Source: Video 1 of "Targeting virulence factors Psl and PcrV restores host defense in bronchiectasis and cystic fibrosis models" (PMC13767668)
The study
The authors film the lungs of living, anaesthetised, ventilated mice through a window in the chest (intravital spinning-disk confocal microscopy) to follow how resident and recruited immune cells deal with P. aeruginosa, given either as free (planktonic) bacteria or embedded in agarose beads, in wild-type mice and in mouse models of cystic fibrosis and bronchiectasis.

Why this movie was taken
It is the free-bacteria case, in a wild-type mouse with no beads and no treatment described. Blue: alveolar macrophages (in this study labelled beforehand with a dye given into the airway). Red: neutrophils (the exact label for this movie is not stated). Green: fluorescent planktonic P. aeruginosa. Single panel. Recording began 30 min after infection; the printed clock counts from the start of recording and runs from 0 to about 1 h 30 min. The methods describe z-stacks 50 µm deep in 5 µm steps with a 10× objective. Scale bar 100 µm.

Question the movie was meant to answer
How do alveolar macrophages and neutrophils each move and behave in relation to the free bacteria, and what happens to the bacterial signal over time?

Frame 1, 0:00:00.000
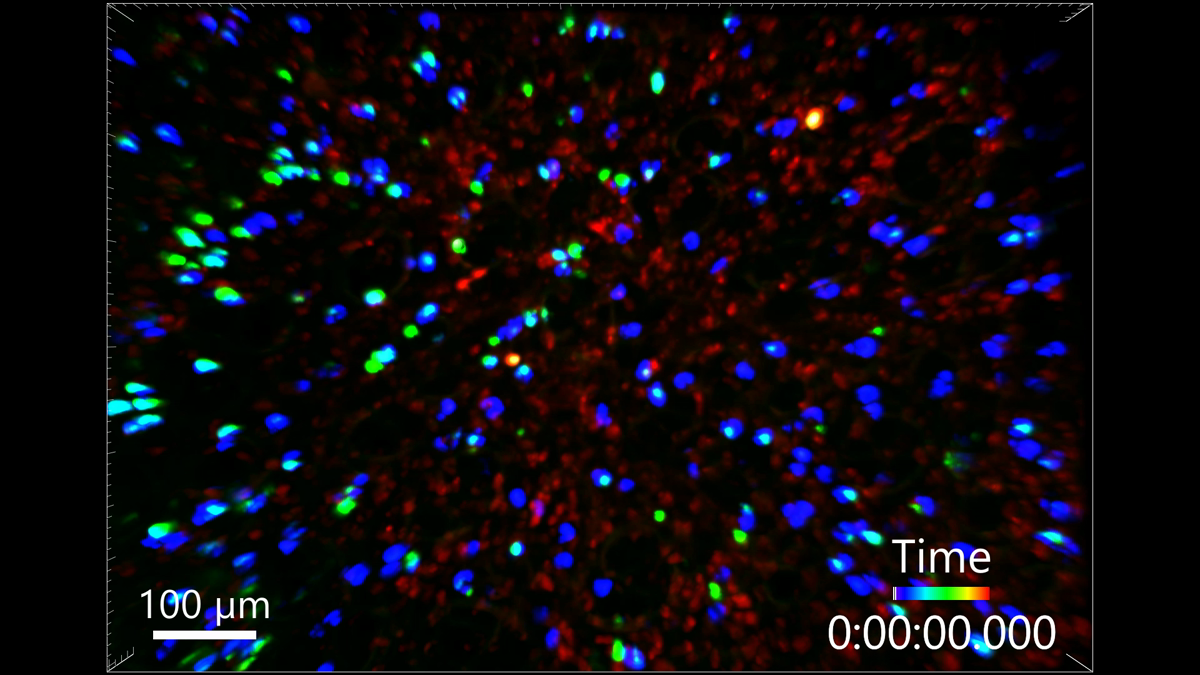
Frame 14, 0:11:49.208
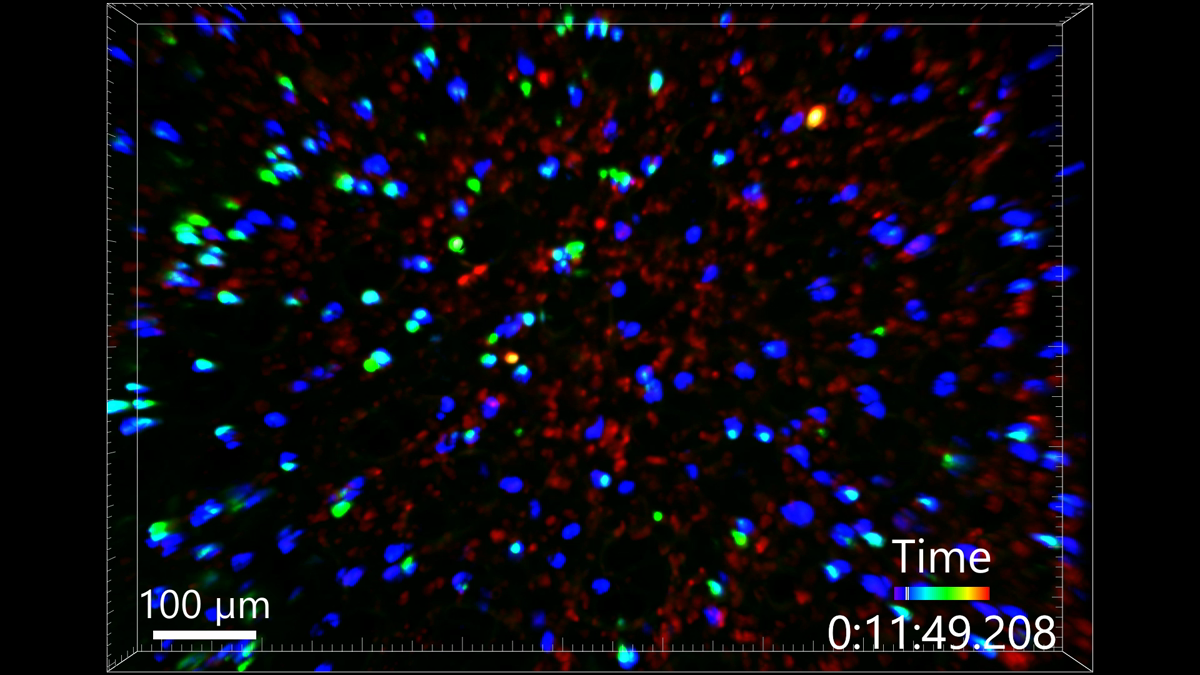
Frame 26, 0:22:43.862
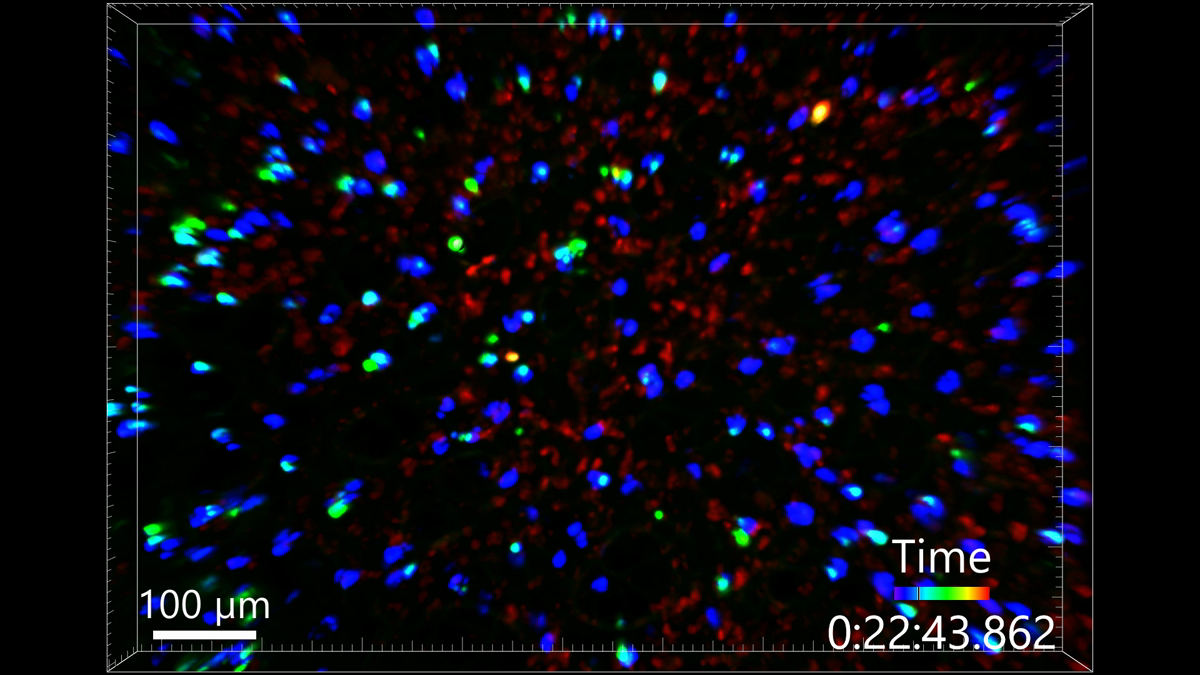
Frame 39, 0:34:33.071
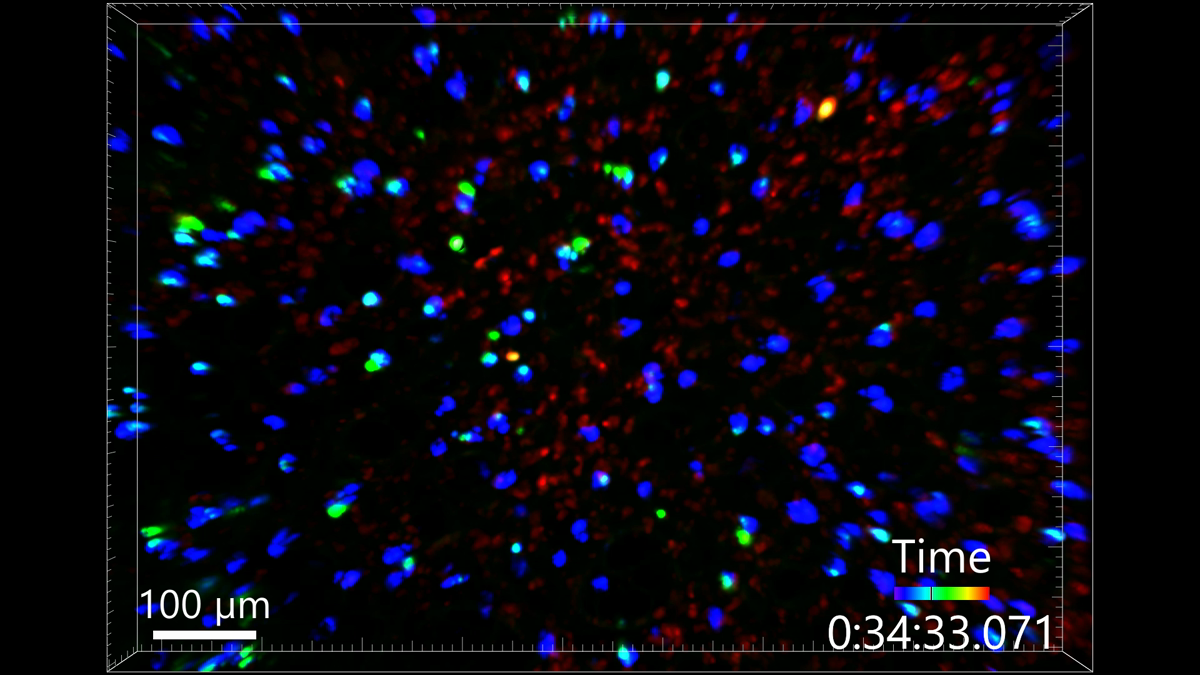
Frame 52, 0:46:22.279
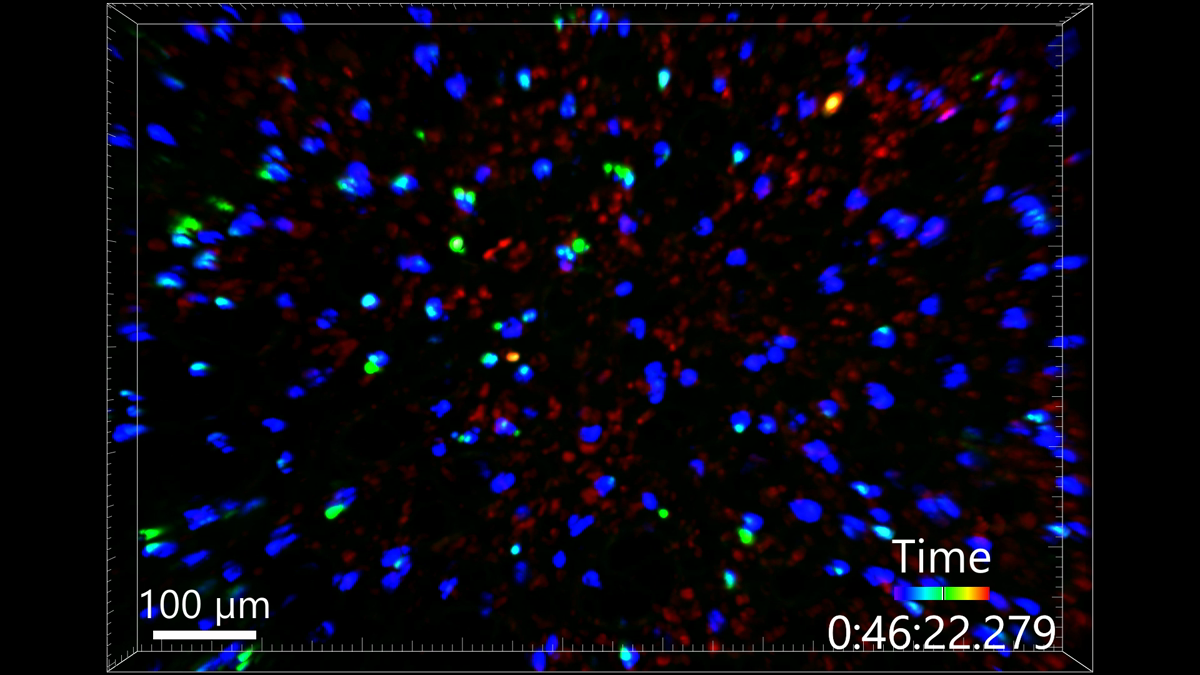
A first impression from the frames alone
Bacterial signal is lost mainly where it overlaps macrophages. Seen: many macrophages on the left that start with strong bacterial signal end with macrophage dye alone, while several dye-poor patches at the far upper left, lower left and left of centre are still bright at the end. Established: phagosomes acidify, and common fluorescent proteins lose brightness in acid. Inference: a macrophage-specific process adds to bleaching, so whole-field signal loss is not a single clearance rate. It could be quenching without killing. The surviving dye-free patches may be the population that escapes macrophages.

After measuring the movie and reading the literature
Bright bacterial clumps fade after macrophages cover them
In one living mouse lung, seven of seven bright green bacterial clumps that became covered by a macrophage ended dimmer than at the moment of covering, and six of seven lost half their signal, while clumps not yet covered mostly kept theirs.

How do free Pseudomonas disappear from the alveoli? The first reader proposed that green signal is lost mainly where it overlaps macrophages, perhaps by acid quenching. The decisive tests (raw unclipped data, 3D matching, a bleaching control, a stable second label, more mice) cannot be run here.

Taken literally, the claim is weak. Sorted by overlap at the start, free patches keep 0.44 and covered ones 0.26 of their signal (p=0.26), and green-only and green-on-dye areas shrink alike. Crops show one reason: many free clumps are later reached by a macrophage, turn cyan and fade; 17 of 25 crossed into overlap.

Treating overlap as changing over time, the claim holds for bright clumps. Seven bright captures could be followed: all ended dimmer than at capture and six halved, 26-40 min later. On a measure that avoids clipped pixels, 11 of 11 patches seen in both states faded faster when covered. At 35 min, uncovered bright clumps kept 0.98 of their signal (n=10) and covered ones 0.51 (n=35, p=0.0015). Macrophage dye at the same spot held or rose in 11 of 12 captures, against a focus change.

Several measurements go the other way. Dim patches show no difference (p>=0.47), nor do unclipped ones as a group (p=0.77). The brightest group is not separated at 15 or 25 min. One dim captured patch did not fade. Two free runs fade on the clip-avoiding measure. Two clumps touching a macrophage kept 0.88-0.91. Tissue background fades about as fast as covered clumps, so covered clumps may simply bleach, while free live bacteria replace their GFP.

Video 2 shows the split in dim and mid patches but not in bright ones; Video 7 has no covered patches to compare. The bright-clump result is therefore not replicated.

The source paper reports uptake and disappearance within two hours and shows two frames of this movie, without decay plots or a bleaching control. GFP loss after phagocytosis is known from neutrophils, where it is oxidant-dependent, and PAO1 reaches acidified compartments in cultured macrophages.

Seen: bright clumps fade after a macrophage covers them, in one mouse. Inferred: uptake. Untested: acid, oxidation, digestion, killing or lost GFP supply. An escaping population is not shown: about seven bright dye-free patches remain, and some may be undyed phagocytes. This is a modest new case of a known effect.

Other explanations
1. Photobleaching alone, with no macrophage effect (10%). For: tissue background fades as fast as covered patches; dim patches fade regardless of overlap. Against: bright uncovered patches at the same clock time hold 0.90-0.98; captures at 12-71 min, flat beforehand. Background rate may be exaggerated by display black level (inference).
2. Clipping hides fading in free bright patches (12%). For: the split is not significant in unclipped patches; two free runs fade on the clip-avoiding measure. Against: that measure still separates the groups (p=0.0001) and all 11 two-state patches; barely clipped free patches (203,237) and (141,424) change -0.0009 and -0.0019/min over 90 min.
3. Depth or focus change at capture (8%). For: projected 50 µm stack. Against: dye holds or rises in 11 of 12.
Separate question, surviving dye-free patches: free bacteria, or phagocytes lacking dye, or autofluorescent debris. Many are about 10-15 µm wide, cell-sized (estimate from crops). Cannot tell.

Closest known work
PMC9900177 (opened in passages), the nearest known: GFP in S. aureus is quenched over time inside neutrophils, oxidant-dependent, tracking viability; used in mouse lung at 12 h by lavage and sections. Same: GFP loss after uptake. Differs: other bacterium and phagocyte, not filmed in the living lung.
PMC13767668 (opened, source): same movie and uptake claim; no per-clump timing.
PMC6586356 (opened in passages): GFP PAO1 in cultured macrophages, some in acidified compartments, macrophage lysis from 1.5-2 h. Differs: culture; no fading timing found in the passages read.
PMC4237912 (opening only, a check, not opened): intravital alveolar S. aureus uptake, 15 min.
The earlier patrolling study (ref. 15) was not found, so prior report there cannot be excluded.
Left as new: only the timing of fading after macrophage overlap for individual P. aeruginosa clumps in the living lung.

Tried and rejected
Fixed start-time classes gave no significant group difference; kept as evidence against the literal wording. Checks included box-edge ticks or the left box line; removed in a check. The capture/half-loss correlation (0.87) is partly built in and not used. Capture criteria differ: 17 of 25 free patches crossed into overlap at least once, 12 met the stricter lasting criterion. Several brightness and time bins were tested without correction for multiple tests. The first script for Videos 2 and 7 failed, rerun in a check.

